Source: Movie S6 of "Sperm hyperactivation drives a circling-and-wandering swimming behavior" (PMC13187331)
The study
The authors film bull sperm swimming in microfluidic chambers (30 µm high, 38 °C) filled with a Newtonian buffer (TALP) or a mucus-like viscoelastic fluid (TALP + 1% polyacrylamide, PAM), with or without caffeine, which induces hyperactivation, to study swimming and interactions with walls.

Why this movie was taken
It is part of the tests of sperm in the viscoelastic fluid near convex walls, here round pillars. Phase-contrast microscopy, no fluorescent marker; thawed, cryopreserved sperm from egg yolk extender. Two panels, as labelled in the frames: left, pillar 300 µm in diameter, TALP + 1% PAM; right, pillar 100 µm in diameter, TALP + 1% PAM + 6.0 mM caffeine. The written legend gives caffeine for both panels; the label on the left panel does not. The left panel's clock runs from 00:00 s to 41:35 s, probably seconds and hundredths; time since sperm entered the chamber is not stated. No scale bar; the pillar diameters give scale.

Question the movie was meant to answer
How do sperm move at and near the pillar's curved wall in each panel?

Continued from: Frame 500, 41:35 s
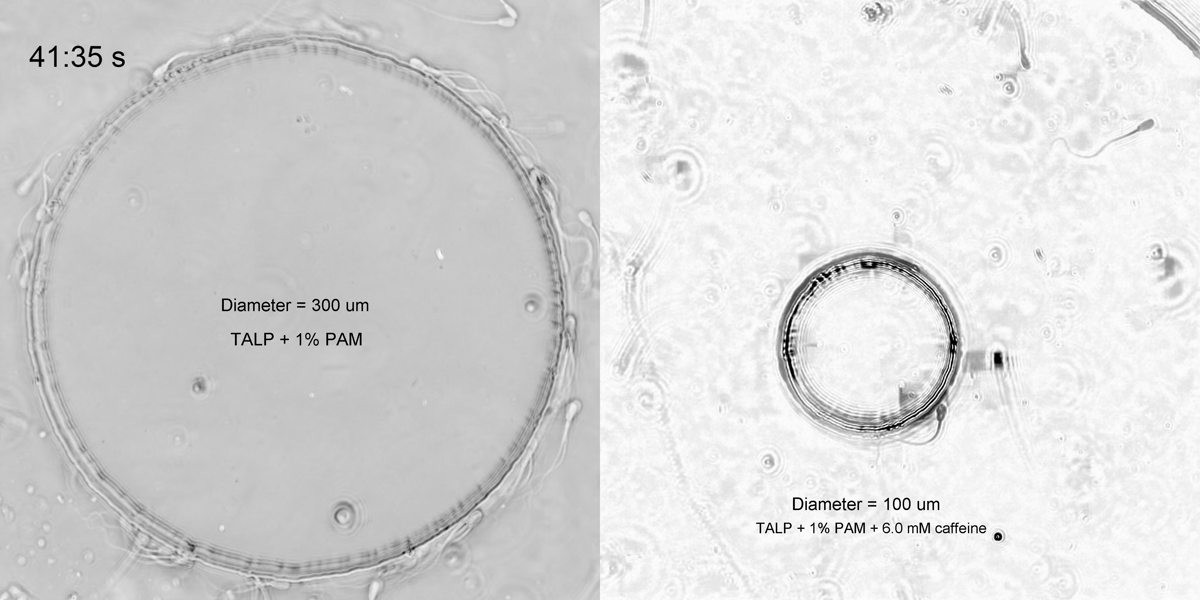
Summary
Bull sperm swim by passing dynein-driven bends down the flagellum. Following a convex wall requires inward turning to match a surface that keeps falling away. At the 300 µm pillar, a crowded rim population circled in both directions throughout: about 9–14 counterclockwise and 4–7 clockwise tracks could usually be counted near the rim, crossing one another at similar speeds. Heads lay at the rim or up to about 25 µm away. Exchange continued. One sperm swam in at 10:25–11:50, struck the rim, turned clockwise and followed the right flank until it drifted out of the field by 31:45. Others left by 06:25 and 31:45, one probably joined by 33:20, and several clockwise arrivals near the top merely grazed the wall (16:10–18:20, 27:45–31:45, 33:20–35:35).

At the 100 µm pillar, one sperm made roughly one and three-quarter counterclockwise circuits. Its gap reached about 24–25 µm (06:25–08:40), it was back at the wall by 11:50, and it held the rim until about 21:35. It loosened from 23:45, orbited about 10–17 µm out, and regained the wall at 35:35, staying to 41:35. Its path curved at a radius of about 55–65 µm throughout, on and off the wall. Asymmetric beating therefore probably supplied most of the turning, with the wall correcting it during contact.

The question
The movie answers this partly. At 300 µm, many sperm follow the curve tangentially in either direction, commonly in overlapping files, but retention is incomplete and steady head contact unnecessary (00:00, 10:25, 31:45, 41:35). At 100 µm, the one sperm that could be followed circles the pillar, alternating between near-contact (19:20, 41:35) and contact-free orbiting (10:25, 31:45). How commonly a tight wall holds sperm is unknown. Curvature and caffeine effects cannot be separated: pillar size, labelled treatment and crowding differ, the legend and left label disagree, and image processing obscures the small pillar's rim. The clock's unit is also unclear, so distances are firmer than speeds. Sustained hyperactivation is not shown.

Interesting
1. The 100 µm sperm may be circling mainly by itself. Its loops fit circles of roughly 57–65 µm radius, offset from the pillar centre by about 5–16 µm, which would explain leaving at the upper right and returning at the lower left twice. A free sperm in the same panel also turned counterclockwise (38:30–41:35). In the paper's Movie S2, sperm in PAM plus caffeine circle without any pillar, most of those traceable counterclockwise, with radii of about 60–130 µm. Other work links such circles to asymmetric beating once viscoelasticity suppresses rolling [PMC8387022]. Confidence is moderate. Test by comparing each cell's path before, during and after pillar contact.

2. Turning side may decide who stays. Clockwise arrivals near the top kept bending to their left, away from the pillar, and left; counterclockwise cells had the pillar inside their turn. One arrival nevertheless became a clockwise follower as its head changed from broad and bright to small and dark (13:40). Movie S7 labels a cell that rolls, reverses its turning sense and becomes trapped, so a roll could explain this, or a change of height. Confidence is high for two-way traffic, moderate for the rule, low for the roll. Test by recording head orientation, height and free turning sense before contact.

3. Wall contact slowed the 100 µm sperm during its first association (about 1.1 against 1.4 µm per frame), but little during the second. Progress pulsed with the beat equally on and off the wall, so pulsing is no sign of pressing. Confidence is moderate, from one cell. Test with high-speed flagellar tracking, with and without PAM and caffeine.

